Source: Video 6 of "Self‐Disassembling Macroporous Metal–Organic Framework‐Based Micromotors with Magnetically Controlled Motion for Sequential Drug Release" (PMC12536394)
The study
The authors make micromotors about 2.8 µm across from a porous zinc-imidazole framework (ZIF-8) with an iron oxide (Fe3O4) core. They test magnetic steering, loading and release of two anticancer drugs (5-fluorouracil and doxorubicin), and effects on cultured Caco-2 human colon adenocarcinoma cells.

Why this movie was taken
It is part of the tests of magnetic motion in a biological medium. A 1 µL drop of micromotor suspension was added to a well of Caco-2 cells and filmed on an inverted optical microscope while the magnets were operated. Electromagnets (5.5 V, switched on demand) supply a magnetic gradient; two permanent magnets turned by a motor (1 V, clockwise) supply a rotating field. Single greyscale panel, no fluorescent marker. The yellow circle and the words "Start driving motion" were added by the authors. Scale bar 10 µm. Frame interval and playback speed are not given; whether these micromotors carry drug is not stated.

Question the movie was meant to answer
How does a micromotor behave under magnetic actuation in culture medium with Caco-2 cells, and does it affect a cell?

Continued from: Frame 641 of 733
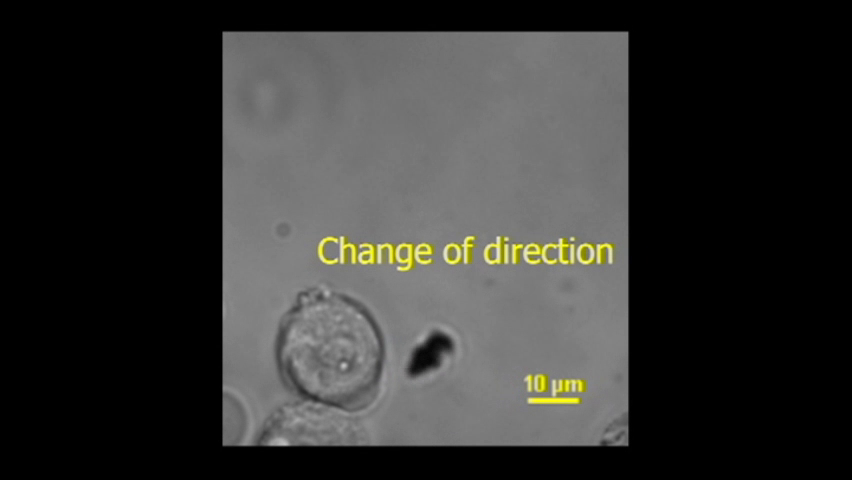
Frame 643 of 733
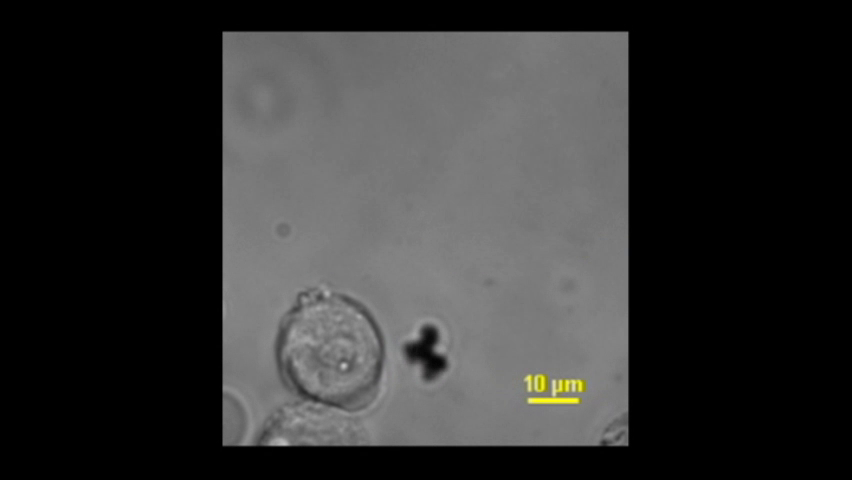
The micromotor clump is still being turned beside the main Caco-2 cell, with little measurable travel. Its hooked, diagonal view, about 12 µm long, opens within two frames into a face of three arms, one ending in two lobes, about 11 by 8.5 µm. The apparent centre shifts only about 1 µm toward the cell, no more than the outline change could produce. The lobe now facing the flank brings the projected gap to about 4 µm.

This is roughly the reverse of the earlier switch from an open to a hooked outline. Moving both ways between these views fits one rigid aggregate tipped by torque on its Fe3O4 cores, though reversible flexing between motors is not fully excluded. All lobes stay joined, with no fragment nearby. Two frames cannot show whether the pull toward the cell has stopped.

The cell's nearest edge, blebs and granules are unchanged, so turning this close again causes no visible deformation.

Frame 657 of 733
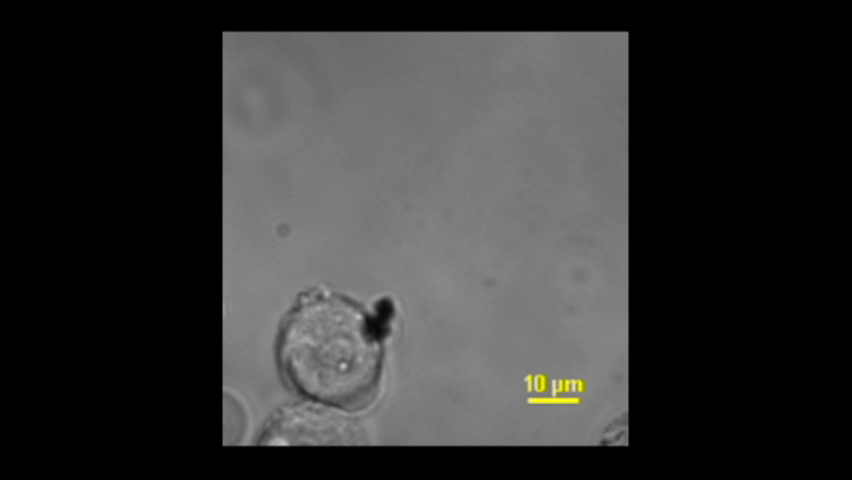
The magnets bring the micromotor clump up to the main Caco-2 cell and then partly across its edge, the strongest candidate yet for physical contact. The clump first turns in place, then moves about 6 µm to the rim. It stalls there, still turning, with a lobe against or just over the edge, before stepping about 5 µm diagonally so that roughly 3 µm of it overlaps the cell.

The stall may mean that the cell surface resisted until stronger pull or a change of face carried the clump past; a pause in the gradient would look the same. The clump probably now rides over or under the rounded flank, though a local dent hidden behind the opaque motors is possible. Overlap alone does not show uptake or membrane penetration.

The cell is not pushed aside, and its visible rim, blebs and inner granules stay in place. If contact is real, adhesion to the dish or neighbour is holding it, or the force is small. No motor visibly separates.

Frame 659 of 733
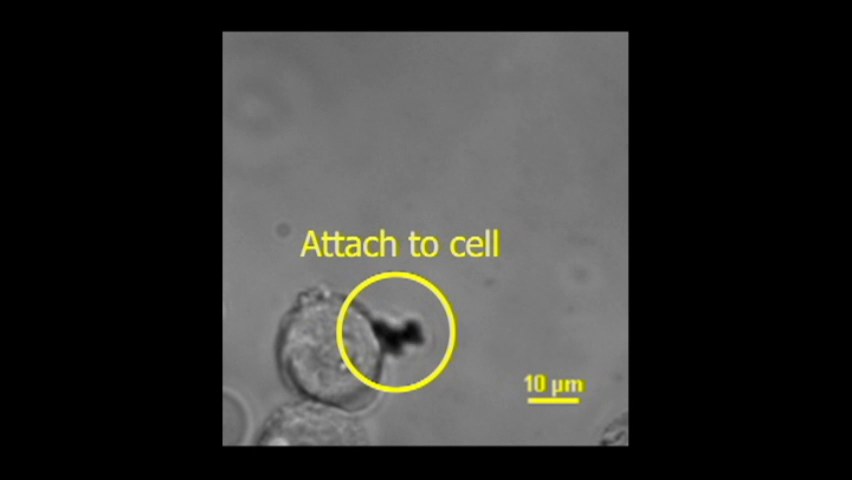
The micromotor clump swings outward while one lobe stays against the main Caco-2 cell's rim, as the authors label it "Attach to cell". Its bulk shifts about 5 µm away, and the roughly 3 µm overlap nearly disappears. The compact, upright clump becomes a chain of lobes about 10 µm long, pointing outward from the flank. A pivot about the contact point, driven by torque on its Fe3O4 cores, would produce this, but a free clump tumbling beside the cell could look the same.

Adhesion is therefore plausible but unproven. Motors could stick through proteins adsorbed on ZIF-8 or through charge interactions with the membrane. The better test is whether the lobe holds while the clump keeps turning or is pulled away.

The uncovered rim is continuous, with no lasting dent or drawn-out membrane, so any hidden indentation was small or recovered quickly. The lost overlap also argues against uptake or deep penetration. The cell's position, blebs and granules otherwise look unchanged.

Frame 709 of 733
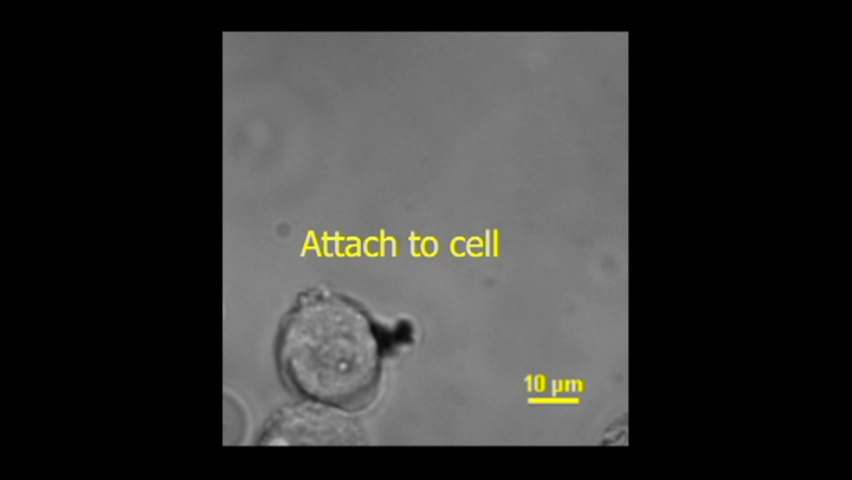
The micromotor clump now stays against the main Caco-2 cell's flank and stops tumbling, and the cell begins to rock with it: good evidence of a real mechanical coupling. The outer end first draws in by about 2 µm as the base settles more broadly along the rim. The same few-lobed face then persists, wobbling by about 0.6 µm and a few degrees, roughly once every 15 frames. That matches the cycle of the free clump's flat spin, so the rotating field is probably still on and its torque on the Fe3O4 cores is being resisted.

The whole cell, including its far flank and bleb cluster, shifts by about 0.1 µm in step with the wobble. A detached cell elsewhere and a fixed speck do not, and the cell showed no such movement while the clump spun nearby without touching. The motors therefore pull or push on the cell itself. Adhesion at several points would do this; a steady gradient pressing the clump against the surface could too, and only a pull away would separate them. The touching neighbour moves a little as well, so some of the force is passed on.

The base of the clump comes to lie up to about 0.9 µm inside the rim's former edge over several micrometres, while the rim on either side hardly moves. This is either a shallow dent or overlap by the opaque motors. No rupture is seen and most of the clump remains outside, so uptake is not shown, and drug or zinc effects cannot be judged.

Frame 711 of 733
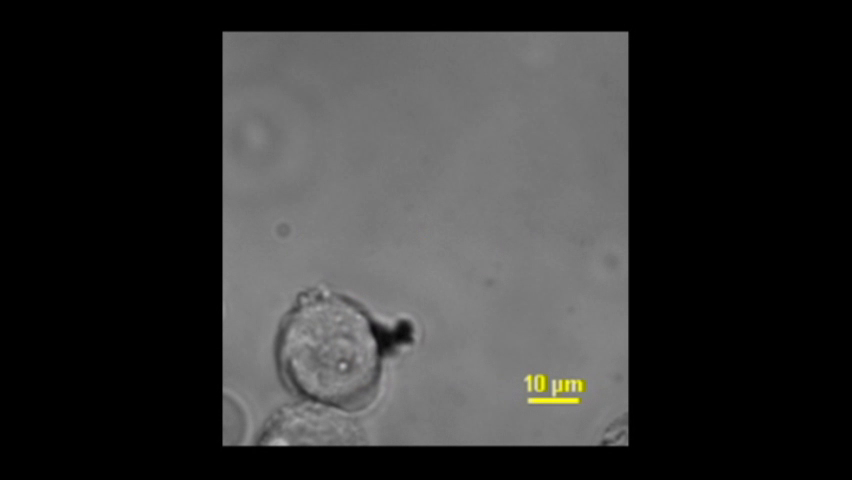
The micromotor clump stays seated on the main Caco-2 cell's flank, without measurable turning or travel over this brief interval. Its base along the rim and its outer lobes keep the same outline. Over equally short intervals earlier, the free clump usually changed face completely, so its rotation is now blocked. Two still frames alone could also mean the field is off, but the regular wobble just before argues that torque on the Fe3O4 cores was still acting, and a pause this short fits the slow part of that wobble. The label's disappearance is only an edit.

The cell also holds still: its rim beside the motors, blebs, flank bulge and bright inner granule are unchanged. No rupture or engulfment appears, but the interval is too brief to judge uptake or any effect of drug or zinc.

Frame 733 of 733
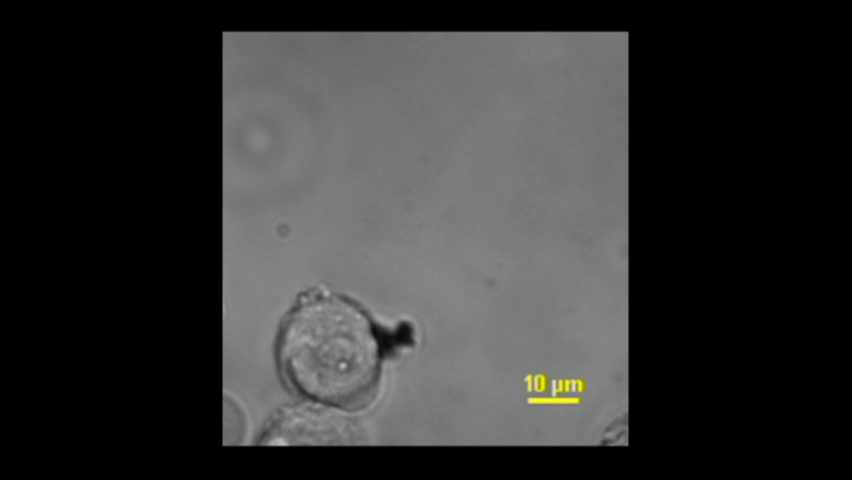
The micromotor clump ends the movie seated on the main Caco-2 cell's flank, held there while the magnets probably still twist it. Its base along the rim stays put, and its body keeps wobbling by about half a micrometre, as it has since it settled, without ever turning to a new face. Brownian jitter would not be expected to repeat at the pace of the earlier spin, so stillness from a switched-off field is an unlikely explanation. An out-of-focus body meanwhile drifts several micrometres out of the field, at another height.

The cell's bleb cluster still shifts by about 0.1 µm with the wobble, and its far flank less clearly, whereas the neighbour and a distant cell do not. The clump is thus mechanically coupled to this cell. Adhesion through several motors is the likeliest link, though a steady gradient pressing it on is not excluded, because no pull away is shown.

The near rim stays intact, with the clump's base up to about 0.9 µm inside its former edge, and no engulfment or rupture is visible. A magnetic clump can therefore be steered to a cell and lodge there without evident gross damage. Uptake, drug or zinc release, and later toxicity remain untested, and the cell's early blebbing leaves its health at the start uncertain.

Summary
Magnets act on the Fe3O4 cores of a lobed clump, probably at least four micromotors. A field gradient probably steers it, while the rotating field turns it; viscous drag makes it stop when the drive does. The title card says the motors are directed to crash with the cells and that playback is three times real speed. From frame 121 the clump tumbled, then passed a rounded, already blebbing Caco-2 cell at 20–30 µm. After a change of direction (231) it reversed and came within about 3 µm by 369. From about 377 to 497 it spun flat, almost in place, showing one face. It met the bleb cluster in projection near 509–513, turning hesitantly, and a lobe briefly crossed the rim near 559. It withdrew to 10–12 µm by 603 and returned to reach the rim from about 649 and overlap it at 657. After "Attach to cell" (659) it settled on the flank by about 667 and only wobbled until 733, roughly in time with its earlier spin, while the cell rocked slightly with it. No rupture or engulfment is visible. The cell's free flanks changed shape slowly from the start, before any contact.

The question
The movie answers this partly. It clearly shows a clump, rather than a single micromotor, being moved, turned, reversed and brought to a Caco-2 cell (121–369, 609–657). It then lodges on the cell (659–733): the regular wobble suggests that the rotating field was still on, and the cell's matching movement shows mechanical coupling. Adhesion is likely, but a gradient pressing the clump on is not excluded, as no pull tests the bond. The only effects of contact seen are this rocking of about 0.1 µm and, at the contact, a boundary up to about 0.9 µm inside the old rim, either a shallow dent or overlap by opaque motors. Slow bleb changes began earlier and cannot be credited to contact. Drug or zinc release, uptake and later toxicity are untested, with one cell, no viability marker and no undriven control.

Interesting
1. The attached clump shakes the cell. Between 667 and 733 it wobbles by about 0.6 µm roughly every 15 frames, close to the 14–15 frames of its flat spin (377–495), and the cell's far flank and bleb cluster move with it, unlike a distant cell or a fixed speck. Torque reaching the cell through several adhesion points would explain this; friction under a pressing gradient could too. Confidence is high for coupling, moderate for continued rotation, low for bond strength. Record the field settings, then switch off the rotation, pull away with a calibrated gradient, and compare motors with and without a serum-protein coating.

2. Turning changes axis near the cell. The clump tumbles while travelling but spins flat while stalled (377–497). Losing the pull, settling on a flat face, or a tilted field could each cause this, and a vertical spin axis would also abolish rolling. In the authors' Video 4, rotating magnets alone still give slow drift, and electromagnets set the course. Confidence is high for the flat spin, low for its cause. Repeat near and far from cells with gradient and rotation switched separately.

3. The cell's surface changes slowly. The bleb beside its vesicle cluster sinks by about 0.5 µm between 121 and 447; the motor-free lower flank bulges by about 1 µm by 525 and nearly 2 µm by the end, forming a crescent, and the bright granule shifts about 0.6 µm. The neighbour's texture hardly shifts, so stage drift does not explain it. Bleb remodelling in a stressed cell is possible, as is slight cell rotation or a local focus change. Confidence is high for the change, low for its cause. Test with membrane and actin labels, annexin V and motor-free controls.

